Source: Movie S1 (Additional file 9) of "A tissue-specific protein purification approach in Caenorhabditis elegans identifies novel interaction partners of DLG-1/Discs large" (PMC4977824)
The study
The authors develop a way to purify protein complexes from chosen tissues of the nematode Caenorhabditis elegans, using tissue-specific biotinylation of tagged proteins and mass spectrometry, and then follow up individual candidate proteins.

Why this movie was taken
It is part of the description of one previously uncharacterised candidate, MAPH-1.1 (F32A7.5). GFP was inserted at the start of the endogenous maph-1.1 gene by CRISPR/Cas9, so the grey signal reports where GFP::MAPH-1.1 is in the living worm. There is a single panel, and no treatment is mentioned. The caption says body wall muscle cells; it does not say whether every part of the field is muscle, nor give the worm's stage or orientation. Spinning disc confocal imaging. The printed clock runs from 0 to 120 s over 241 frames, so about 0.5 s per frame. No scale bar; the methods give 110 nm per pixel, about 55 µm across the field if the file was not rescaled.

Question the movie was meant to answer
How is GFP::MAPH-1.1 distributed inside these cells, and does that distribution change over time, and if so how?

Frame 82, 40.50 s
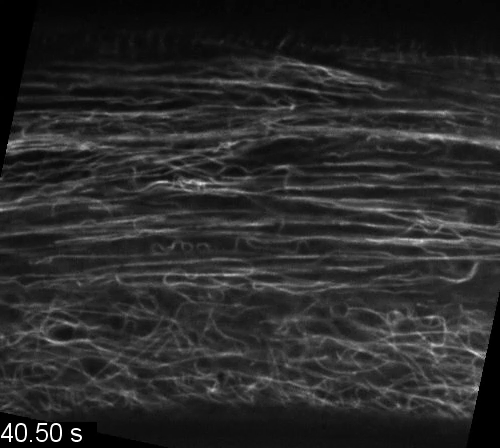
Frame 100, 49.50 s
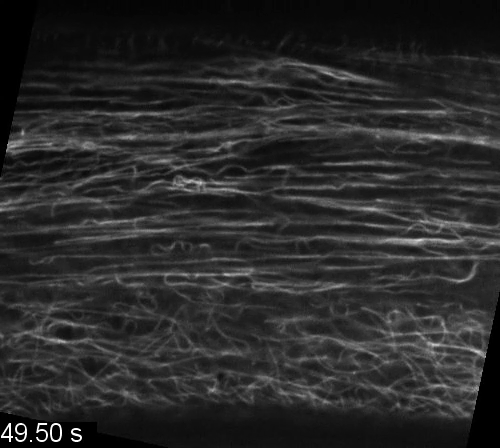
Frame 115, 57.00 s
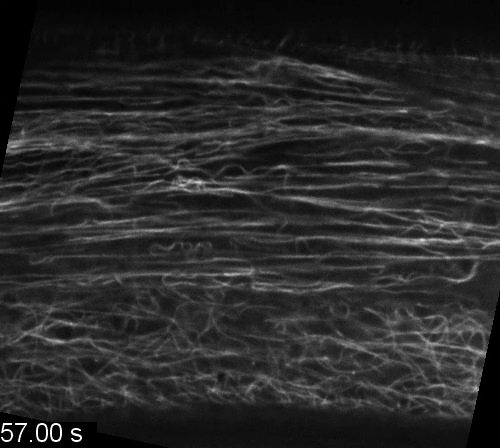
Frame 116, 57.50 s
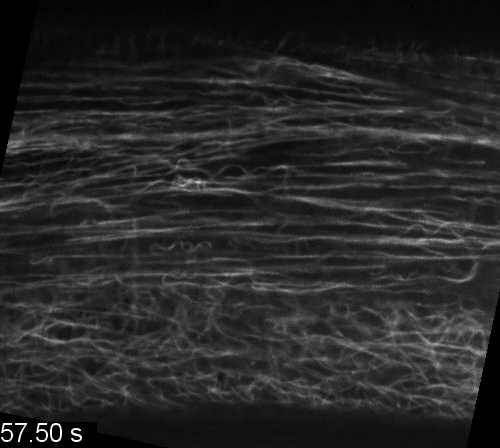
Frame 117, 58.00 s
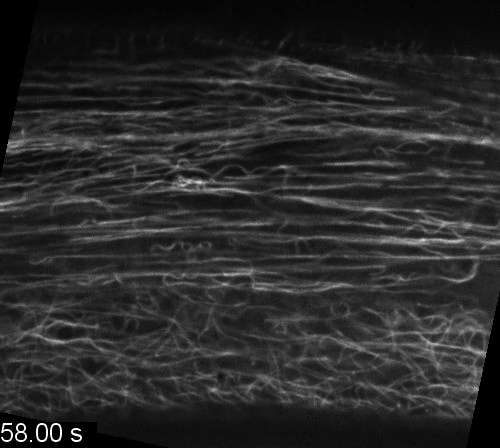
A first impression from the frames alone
A chain of regular small curls stays in one place for over a minute, reversing between closed loops and open waves with little change of span. Seen: the curls appear by about 38 s, open, tighten, apparently break and rejoin, and finally fall into rings and fragments, while filaments just beside them stay straight. Established: a free microtubule straightens elastically, so sustained tight curls need confinement, load or lattice change. Inference: fluctuating motor force on a filament held at several points, or a three-dimensional coil whose arcs leave focus and make false gaps. A coil would explain repeated breaking and rejoining better than repeated severing.

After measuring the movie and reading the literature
Tight microtubule curl held in worm muscle
In one place in one living worm, a microtubule-like filament stays bent into micron-sized curls for about a minute while straight filaments run beside it, and what looks like a second filament forms a ring next to it, opens once and closes again.

What cannot be settled comes first. There is no volume data, no marker for anchors or motors, and no second body-wall-muscle movie. Everything below rests on one curl chain in one of six movies, and its cause is untested.

Seen: a curled filament lies in a dark lane between straight ones from the first frame, not from 38 s as first reported. It keeps its form for about 64 s: traced in 8 windows between frames 20 and 127, its contour is 6.6-7.3 um within a span of 4.0-4.5 um every time (guided trace). Its typical bend radius is about 0.67 um (one trace). Drift is negligible. So the left chain does not keep reversing.

At 37 s an arc comes up in an empty spot to the right, becomes a ring, flattens at frames 91-95, and arches and closes again (by eye). This is the only clear open-close cycle, one event in one of two objects, and my numerical closure score did not resolve it. Signal there rises severalfold, so material is added. The apparent chain is best read as at least two filaments, which goes against the first reader's single filament, though only volume imaging would prove it.

Between frames 128 and 157 the left chain changes. Its crest flattens, its left hook unrolls and its left end moves rightward. The movement is about 0.14 um/s along x, against about 0.85 um/s plotted for shrinkage in this tissue. As the left box loses signal the next gains, and the three-box total falls only 10-20%. I infer partial drawing-in. Against that, a distant background gave a 26% loss, motion round the hook may be faster than its x component, later frames include new filaments, and the label is a fast-exchanging protein rather than tubulin.

A coil remains possible: the right arc is blurred at first, amplitude falls on tight bends, and a bright flat bar could be a ring on edge. Arc width equal to straight filaments and unconserved signal at the bar count against it. Breaking and rejoining is not needed.

Persistence is ordinary: random muscle patches are at least as self-similar over 30 s. Other hooks and loops occur in this movie and in Movie S5, uncounted.

The source paper describes shrinkage and exchange; no bending was found in the passages and figures examined. Pinning and pulling of microtubules into local bends is established in cultured kidney cells, with pinning usually under a minute. What is left is a single unreported muscle example, somewhat long-lived, of a known behaviour.

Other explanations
Three-dimensional coil with arcs leaving focus (about 20%). For: the right arc is blurred on first appearance (f73-75), a flat bright bar at f100-101 could be an edge-on ring, and amplitude falls on tight bends (correlation -0.52 at f80-89, -0.37 at f104-113, a check, the latter from a trace that missed the left hook). Against: fitted width 3.6 px against 3.4-3.5 px for straight neighbours, though fits hit their limit near the ring; signal at the bar is not conserved, about 2,900 to 3,600 in f99-100 and still climbing. Only volume imaging decides.
Plain depolymerisation of the left end (about 30%): a loss of signal fits, slow withdrawal and gain in the next box do not.
Several short overlapping filaments within the left chain itself (about 15%): its outline looks continuous in f80-103.
Growth against an obstacle or cell edge as the cause of bending (about 25%): fixed bounds fit; not separable from pinning here.
Repeated breaking and rejoining of one filament (about 5%): not needed. One early gap does open at the left (f9-17) and the left piece then fades by f25-30; severing or two touching filaments cannot be told apart.
Intrinsic lattice curvature (about 10%): untested.
Actin rather than microtubules (about 5%): the paper itself does not exclude actin binding in muscle.
Drift, saturation or splice artefact: rejected.

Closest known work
PMC4790857, 'Transient Pinning and Pulling' (passages read). Same: local microtubule bends form away from cell edges, against stationary points along the filament, and relax on release. Differs: LLC-PK1 cells, bends with an oxbow shape, photobleached marks and dynein inhibition to show the cause, typical pinning lifetime under 1 minute. Left as new here: one example in C. elegans body wall muscle, with multiple small curls held about 64 s, at or slightly beyond that lifetime, and no causal test.
Not opened, abstracts only: PMC13159159 (kinesin-driven buckling damages microtubules in vitro), PMC12056559 (pinned driven filaments rotate or beat in simulations), PMC3187798 (higher-mode buckling in cells), PMC6529516 (Futsch, the fly MAP1B homolog; synaptic loops are only my recollection). One search on worm muscle microtubules returned no paper on curls.

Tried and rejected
Ridge-mask hole counting missed rings plain by eye. The closure score stays near zero on a straight neighbour and an empty patch but cannot date the right ring's opening, and a third control (lower filament) rose to 9 late on, as that filament also bends. A whole-movie ring detector fired on every gap between filaments. Automatic tip tracking stuck at gaps; lane-edge positions replaced it. Two of the first three contour traces missed the left hook; retraced with fixed waypoints in 8 windows. Early integration with a distant background gave negative values; repeated with local background. One script failed. Dense-body spacing was not testable.

